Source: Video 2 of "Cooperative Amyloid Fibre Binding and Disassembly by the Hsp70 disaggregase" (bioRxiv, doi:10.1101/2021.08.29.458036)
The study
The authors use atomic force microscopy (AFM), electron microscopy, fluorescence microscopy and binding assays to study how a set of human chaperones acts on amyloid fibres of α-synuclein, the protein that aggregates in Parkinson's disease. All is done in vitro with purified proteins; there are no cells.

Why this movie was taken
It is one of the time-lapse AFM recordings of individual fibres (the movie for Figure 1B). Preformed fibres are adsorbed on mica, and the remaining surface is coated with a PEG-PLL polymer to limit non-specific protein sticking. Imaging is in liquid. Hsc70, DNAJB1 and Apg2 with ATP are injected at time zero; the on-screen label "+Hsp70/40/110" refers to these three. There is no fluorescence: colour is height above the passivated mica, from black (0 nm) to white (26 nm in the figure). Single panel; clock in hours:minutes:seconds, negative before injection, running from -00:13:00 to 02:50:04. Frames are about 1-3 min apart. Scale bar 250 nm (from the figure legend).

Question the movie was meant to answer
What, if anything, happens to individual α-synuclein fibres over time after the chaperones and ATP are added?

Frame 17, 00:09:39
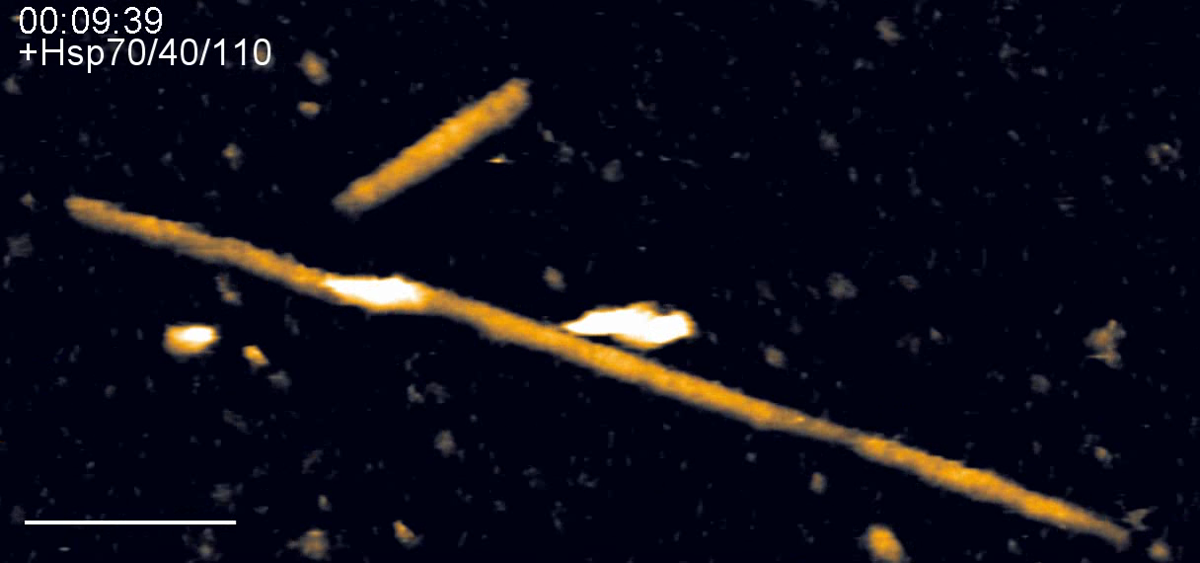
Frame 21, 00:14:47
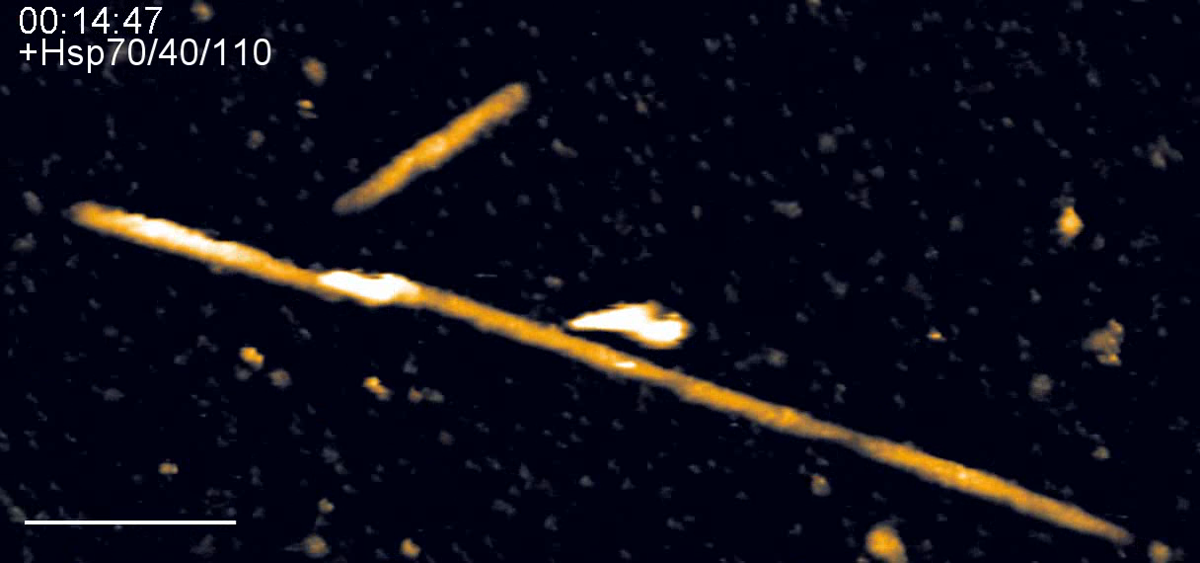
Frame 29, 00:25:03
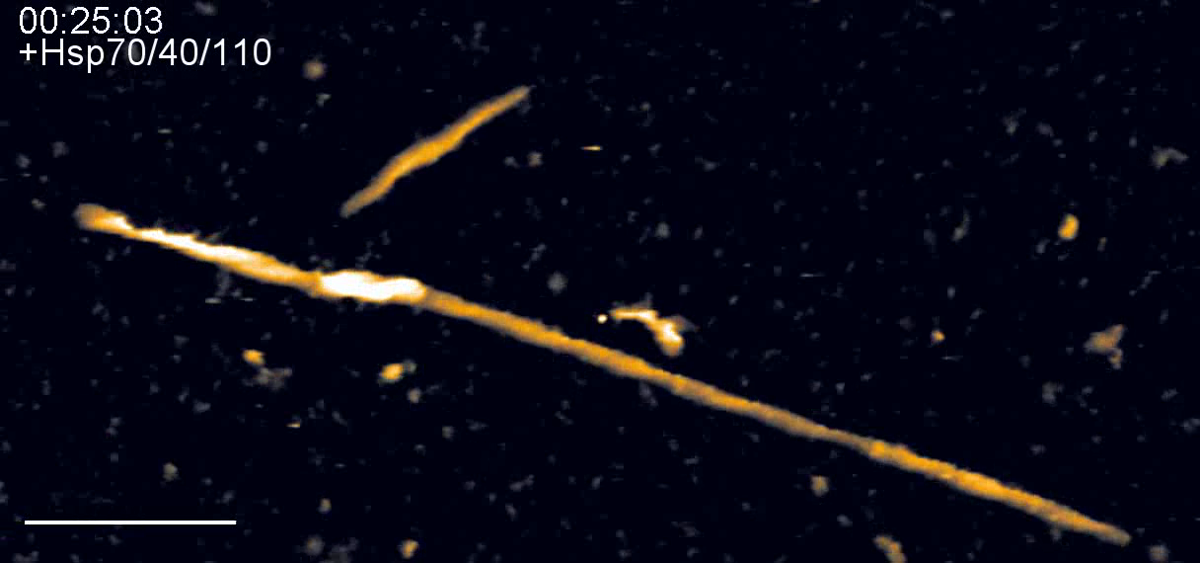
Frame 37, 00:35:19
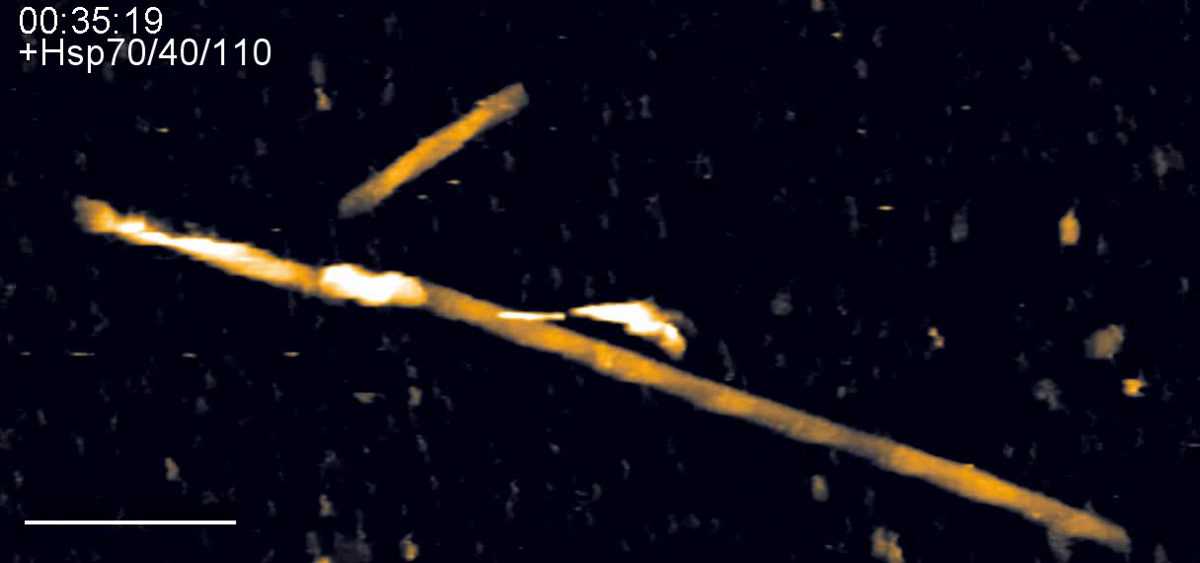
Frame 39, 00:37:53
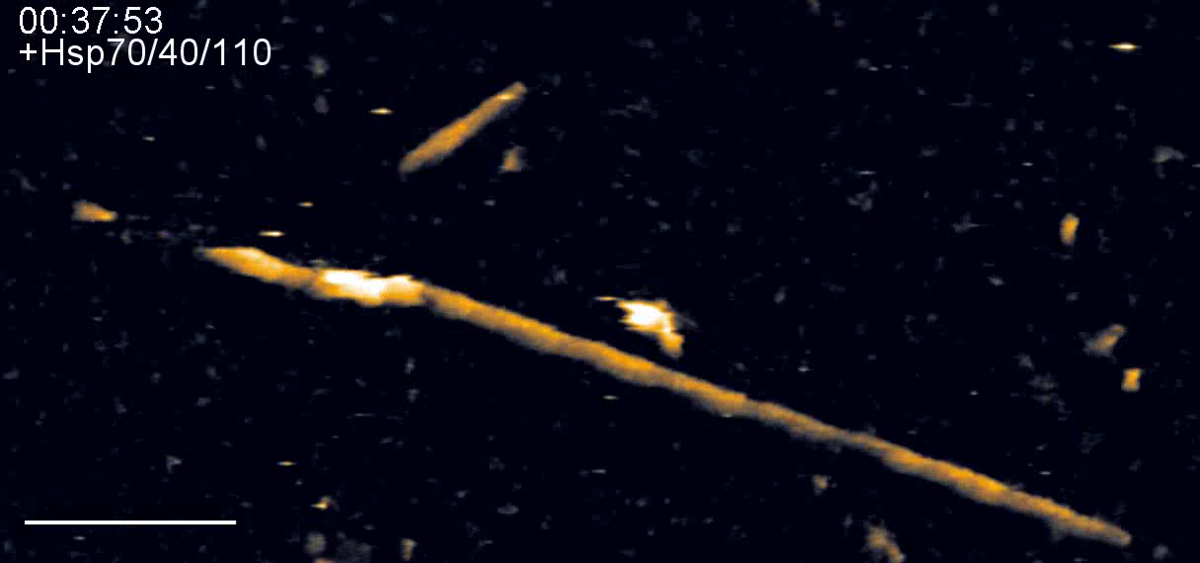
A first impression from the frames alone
Height domains set up in the first minutes coincide with where later losses stop and start. Seen: soon after injection one stretch toward the far end fails to gain height, and from 00:08:22 a taller segment begins abruptly beyond it. About 90 min later the second loss stops near this low stretch, and by 01:47:11 the eroded end lies at about the start of the taller segment. In the fourth loss (02:05:09) the tall middle of the far piece goes, while the lower stretch next to the break survives as the stump, and a low tapered outer scrap lingers for a while. Inference: the fibre may be divided into segments that differ in chaperone binding (a change of polymorph, a defect, or poor accessibility), and these boundaries may decide how far a run goes. The tall stub that halted the third run does not fit, so coating height cannot be the only rule.

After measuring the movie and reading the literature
Pre-existing thin spot marks one disassembly stop
One stretch of a single Parkinson's-protein fibre was already thin before chaperones were added and stayed thin, and one of four rounds of disassembly ended there; early heights did not predict the other boundaries better than chance.

The first reader proposed that height domains formed minutes after chaperones were added mark where, an hour or more later, an alpha-synuclein fibre is lost or spared. Two things count against this: the stretch was there beforehand, and only 1 of 4 usable loss boundaries lies at an early minimum.

I measured height along the fibre in all 142 frames. The low stretch is real. It lies about 350 nm from the far end, does not move, and fails to thicken while most of the fibre does. A taller stretch begins abruptly beyond it by frame 16. The second loss halts in it, and the fourth leaves a stump beyond it.

Its origin was misread. It is about 2 nm below its flanks in 10 of 10 frames before injection, and visible by eye in frames 7 and 9. It could be a low point of the fibre's twist, but an equal dip 183 px away filled after injection while this one sank further, so twist alone fits poorly. Cause and chaperone occupancy are untested.

The general rule is not supported. The first loss stopped inside a tall coat, the mid-fibre break fell on a local high, and the fourth loss began 33 nm from the early step. Random positions match early minima or steps about as well (p 0.22-0.75). With three or four boundaries a modest effect would be missed.

The authors' account, that a raised, chaperone-dense segment is lost in a burst, explains part of the rest. The fourth loss starts at the edge of a segment that jumped in height in frame 105. But the second starts 20-33 px outside its raised zone, and none of four losses stops within 20 px of the main raised zone's end. What sets the stops here remains open.

In the one other AFM movie, height bands also predate injection (r=0.81). A break lies by a dip, but the run's own end does not, and another dip was passed. This is no replication.

The paper shows this fibre in Fig 1A and Supp Fig 1 without mentioning the stretch. It reports no relation between burst lengths and helical repeat, as does the published version, PMC9379549. A non-periodic barrier was not tested. Of two dips, the one that stayed unfilled ended a run: a reason to check all 26 bursts, not a claim.

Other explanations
1. The non-thickening stretch is a barrier or poor binding site. For: of two equal pre-injection dips, the one that filled was run through and the one that did not fill ended the run (n=2 dips). Against: only 1 of 4 boundaries; shuffle tests not significant; the authors reject helical arrest. About 0.25.
2. A blob deposited beside the dip (s~783-819, from about frame 70) held the end of loss 2. For: the bright end touches it in frames 86-87. Against: the final end at 848 lies beyond it. About 0.12.
3. Early chaperone-made domains dictate all boundaries (original wording). Against: dip predates injection; 3 of 4 boundaries do not fit. About 0.03.
4. Drift, tip or display artefact. Against: no drift; present in every frame and tip state. About 0.02. Apparent width does vary with tip state.
Rivals 1-3 concern why the stop matches; 4 concerns the dip itself.

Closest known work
Nearest: PMC9379549 (published version, EMBO J 2022), passages opened. Same: raised segments precede bursts; helical height undulation before injection; helical arrest tested by burst length and rejected. Left as new: one fixed, pre-existing, non-thickening stretch followed over time, and local height at each stop in two fibres, with a null result overall.
PMC12623964 (2025), passages opened: separate polymorphs differ in disaggregation and fragmentation; no domains within one fibre in what I read.
PMC11955550 (2025), passages opened: ordered chaperone trains prime bursts; no difference in DNAJB1 binding between two polymorphs, which weakens the junction idea; no stop mapping in what I read.
PMC9138312, PMC9814634: seen in search only, not opened.

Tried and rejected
Drift and repeated frames: none that matter (frames 3-4 near-identical, before injection). Dip only after injection: rejected. Boundaries against minima and steps, three epochs, both fibres: none significant; the step test is weak because many steps are detected. My own first explanation, that fresh raised segments set the boundaries: tested and narrowed, 1 of 2 internal starts and 0 of 4 stops matched within 20 px. Simple twist node: weakened by the unequal fate of two equal dips. The stop of loss 3 near s~277 was left out of the shuffle tests because an aggregate saturates there. Short fibre not profiled.

